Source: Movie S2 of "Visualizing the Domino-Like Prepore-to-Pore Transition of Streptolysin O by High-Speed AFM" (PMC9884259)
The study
The author uses high-speed AFM to watch purified streptolysin O (SLO), a pore-forming toxin of Streptococcus pyogenes, on an artificial membrane. SLO subunits assemble into ring- or arc-shaped oligomers. Earlier work described two states of different height: a higher prepore and a lower, membrane-inserted pore.

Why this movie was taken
It is part of the basic description of wild-type SLO. No cells are present: SLO was added at 0.2 µM to a supported bilayer of 40% DOPC and 60% cholesterol on mica. There is no fluorescent marker; the image is a map of surface height, where by the usual AFM convention brighter means higher. Single panel, one frame every 200 ms, printed clock from 0 to 1.4 s. Scan area 160 × 160 nm (80 × 80 pixels); scale bar 40 nm.

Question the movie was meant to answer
Does the height or shape of individual SLO oligomers change over time, and if so, when, where and in what manner?

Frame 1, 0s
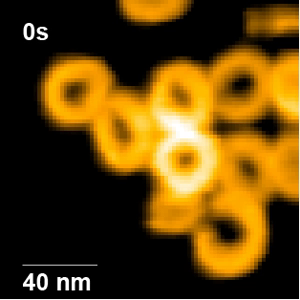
Streptolysin O is a cholesterol-dependent cytolysin, and here purified toxin sits on a cholesterol-rich bilayer with no cell to repair or resist it. In this toxin family, soluble monomers bind cholesterol through domain 4, slide on the membrane and join side by side into arcs or rings. These first stand upright as a prepore. Domain 2 then collapses, lowering the complex by several nanometres, while helical bundles in domain 3 unfold into hairpins that cross the bilayer as a β-barrel. A drop in ring height can therefore report insertion, and the movie asks whether single oligomers make that change, and how.

At the start, the toxin has already assembled into a crowded cluster of touching oligomers. Most are closed or nearly closed and similar in height; the lowermost one has a weak spot on one side of its rim, so it may be an arc. One central ring stands clearly above its neighbours around its whole circumference, and is highest where it meets the ring above. It is probably a prepore among inserted pores, though height alone, without a calibrated scale, cannot prove this; it could also be lifted by crowding. The dark centres do not show open pores, because a prepore ring is hollow too.

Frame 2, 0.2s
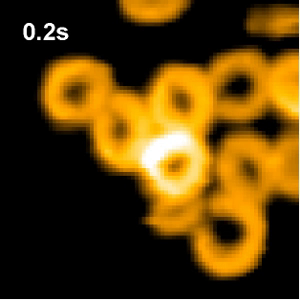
The tall central oligomer has moved within the cluster without dropping to its neighbours' height. It slides about 5 nm away from the oligomer on its right and from where the upper ring stood, opening a gap on its right, and the upper ring follows it by about 2 nm. The left-hand and outer rings stay put, so the toxin itself moves and not the whole field. This mobility fits the idea that the central ring is still a prepore, held to cholesterol mainly by domain 4: suilysin prepores are highly mobile (PMC4381977), and perfringolysin O oligomers move less once inserted (PMC9457685). It is not proof, since the low upper ring moved too, perhaps because the two are in contact.

The central ring's height has also become uneven. The highest part is now a broad arc of rim facing the upper and left rings, while the opposite side looks slightly lower than before yet still above most neighbours. The ring is probably tilting, or riding up against those two oligomers; the tip may also have nudged it. Some subunits starting to collapse before others is possible, but one 0.2 s step cannot separate that from a rocking ring.

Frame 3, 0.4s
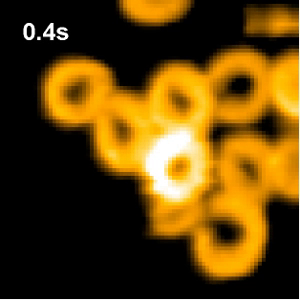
The central oligomer is still in its tall state and has not started a lasting drop. Its highest stretch of rim now runs from the contact with the upper ring, around the left side, to the lower edge, so more subunits stand at the top of the height range than 0.2 s ago. The right side stays lower, but has risen slightly instead of sinking towards the neighbours.

That rise weakens the idea from the last note that some subunits had begun to collapse. β-barrel insertion in this toxin family is thought to be practically irreversible, so a rim that regains height is more likely tilting or rocking on its domain 4 contacts, probably as a prepore pressed against its neighbours. Tip contact could add to this. The ring's sideways shift is only about a pixel, too small to interpret.

The surrounding oligomers keep their height and positions, as expected if they are already inserted, although close packing alone could hold them still.

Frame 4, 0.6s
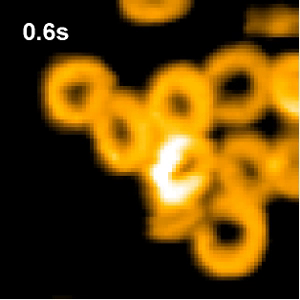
Part of the central oligomer has now dropped to the height of the surrounding rings, while the rest still stands tall. Roughly a quarter of the rim, on its right and upper right, was clearly raised 0.2 s ago and now matches its neighbours; the left and lower subunits remain high, leaving a tall C-shaped stretch. This is the first time any part of the ring has reached its neighbours' level, so it revives the idea, weakened in the last note, that some subunits collapse before others. If so, domain 2 is probably folding down along one stretch of a prepore, and insertion need not be all at once around the ring.

AFM builds each image line by line, but low and high rim lie on the same scan lines, so a whole ring switching mid-scan cannot explain the C. The lower edge of the low sector runs nearly along a scan line, so the right side may have dropped during the scan, making the sector's exact extent partly a timing effect. The tall rim has also withdrawn several nanometres from the left-hand ring it had been pressed against. A ring slipping off that support and tilting could therefore contribute, though it would not easily bring one sector fully to the neighbours' height while the rest stays at the top. A lasting low side would favour collapse; recovery would favour rocking. The other oligomers barely change.

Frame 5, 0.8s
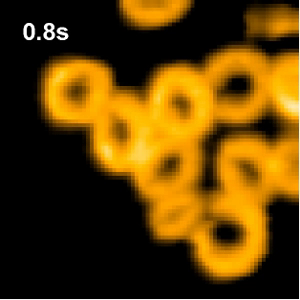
The central oligomer has now come down around its whole circumference, probably completing its change from prepore to inserted pore. The left and lower subunits that still stood tall 0.2 s ago have joined the low right side, and the rim still encloses a hollow centre, so the complex sank without visibly breaking apart. Simple tilting would keep one side raised, so it explains this poorly; a ring settling after being lifted by crowding remains possible until the low state proves lasting.

The order, right side before left, fits domain 2 collapse spreading between subunits. Work on perfringolysin O has proposed that subunits convert together in groups of six, with weaker coordination between groups (PMC11940705), which would also give a ring that is briefly part prepore, part pore; this movie cannot resolve such groups.

The ring also sits about 5 nm further left than when its hollow was last clearly outlined, with a wide gap on its right and a slightly raised contact with the left-hand ring, perhaps as insertion relieved packing strain. The deeper centre does not prove that lipid has left the pore, because a lower rim also lets the tip reach further down.

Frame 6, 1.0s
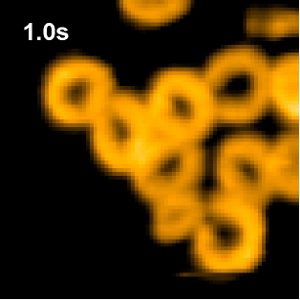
The central oligomer stays low around its whole rim, which is what an inserted pore should do. Its height matches the rings beside it, its hollow persists, and it has hardly moved since the last frame, with the gap on its right still open. A ring merely rocking on domain 4 could have tipped back up, as the right side did earlier, so this favours domain 2 collapse with β-barrel insertion. One further 0.2 s interval is still short, and a ring settling flat as a prepore is not excluded. The slightly raised spot where it meets the left-hand ring has faded a little, and the upper ring has shifted about 2 nm toward the central one, perhaps because packing strain eased.

The lowermost oligomer changes in its interior. Its hollow, until now down at the level of the surrounding membrane, has become shallower and smaller, while its outline and rim height stay nearly the same and the weak spot in its upper-left rim persists, still consistent with an arc. Lipid or loose toxin may have entered the lumen. Its lower edge is also cut off along a scan line with a thin streak beneath, so a nudge by the tip, or material it dragged, could be involved. Its rim does not drop, so this is not a second insertion.

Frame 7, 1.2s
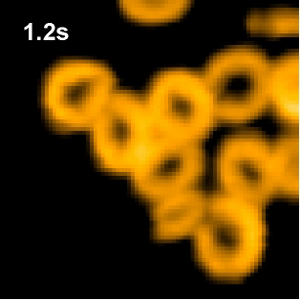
The central oligomer has stayed low around its whole rim for a third consecutive frame, so the low state has now lasted at least 0.4 s. Its position and hollow are also almost unchanged. The right side regained height within one interval before the drop, but nothing has risen since, which further favours domain 2 collapse with β-barrel insertion over rocking. Height alone still cannot show that the hairpins have crossed the bilayer or that the pore is open.

The lowermost oligomer has its full, rounded lower edge back and the streak is gone, so the cut-off edge was momentary and no subunits were lost. Its hollow, however, has not recovered and is shallower still, so the change inside this ring outlasts the disturbance. The hollow of the oligomer at the upper right stays as deep as before, which argues against a blunter tip as the cause and for something local, such as lipid or loose toxin inside the lumen. The weak spot in its upper-left rim persists, which fits a stable feature such as an arc end or a missing or low subunit. The other rings barely change.

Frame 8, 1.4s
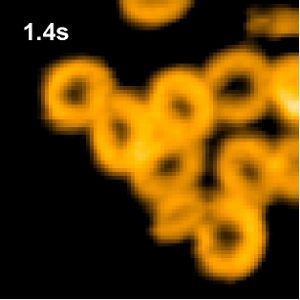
The central oligomer ends the movie still low around its whole rim, level with most of its neighbours and with its hollow intact. It has now held this state for four frames, at least 0.6 s, without any side rising again. It was tall through 0.4 s, partly low at 0.6 s and fully low by 0.8 s, so the descent took at most about 0.4 s and has not reversed. This best fits domain 2 collapse passing through a partly lowered intermediate, with β-barrel insertion probably locking the result. One oligomer cannot show whether this route is general, tip force could have helped trigger it, and height does not report an open pore.

The gap on its right persists; the slight deepening at its lower end is near the pixel limit, so it is not evidence of a new movement. The lowermost oligomer keeps its shallow hollow for a third frame and its weak spot is still there, slightly less deep, so whatever filled or narrowed its lumen is staying. The oligomer at the right edge again shows a raised stretch of lower rim. No other rim drops, so no second collapse is visible.

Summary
Streptolysin O binds membrane cholesterol and assembles side by side into arcs or rings. In this toxin family, the upright prepore then lowers by about 4 nm as domain 2 collapses (PMC4714976), while domain 3 hairpins form a membrane-spanning β-barrel.

At 0 s, one central oligomer stood taller than most of the crowded cluster. By 0.4 s it was still tall, but unevenly so, after shifting about 5 nm. At 0.6 s roughly a quarter of its rim, on the right, had dropped while its left and lower subunits stayed high. By 0.8 s the whole rim was low, and it stayed low through 1.4 s with its hollow intact. This best fits a prepore-to-pore transition that spread along the oligomer, though the movie shows height and not β-barrels or leakage.

Two neighbours also changed. The oligomer above moved about 4 nm toward the central one, in two small steps at 0.2 and 1.0 s. The hollow of the lowermost oligomer became shallower from 1.0 s onward.

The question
Largely answered for one oligomer. The central one is tall through 0.4 s, mixed at 0.6 s and low from 0.8 to 1.4 s. It goes down in at least two visible stages, right side first, so subunits need not collapse all at once. Its ring shape survives, while it shifts sideways and opens a gap from its right neighbour.

The 0.6 s frame is the only view of the intermediate, so a brief tilt there remains possible. Other movies of the study make partial collapse more likely. In Movie S1 a ring kept one side low for three frames before the rest dropped, although its author describes that transition as simultaneous. In Movie S4 a mutant ring given DTT kept a tall crescent for over a second. A later paper on perfringolysin O also takes this study as evidence that prepore and pore subunits can coexist in one oligomer (PMC11940705). Without calibrated heights, insertion here is inferred, and tip force may have contributed: pressing on perfringolysin O prepores can trigger the collapse (PMC4714976). One event cannot show how often each route is taken.

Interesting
1. The upper oligomer moves toward the central one while the left-hand oligomer stays put, so stage drift is unlikely. Contacting complexes may exert forces on each other, so that packing influences collapse. The movement is fairly sure though each step is only about one scan pixel; the coupling is a guess. Compare collapse times and displacements of isolated and touching rings.

2. The oligomer cut off at the right edge keeps a raised stretch of lower rim, strongest at 0.8 and 1.4 s. It may be an uncollapsed or strained segment, or overlap with a neighbour. Confidence is low. A wider, longer recording with calibrated heights, plus a disulfide-locked prepore mutant, would help.

3. The lowermost oligomer's hollow lay at the level of the surrounding membrane until 0.8 s, then became shallower and smaller at 1.0, 1.2 and 1.4 s. Its outer outline hardly changed and its upper-left weak spot persisted, so closure of the arc is not the simplest reading; lipid or loose toxin may have entered the lumen. A blunter tip is unlikely, because the upper-right oligomer's hollow kept its depth. The change is clear, its cause a guess. Repeat at lower force and follow the floor height and the arc gap over time.

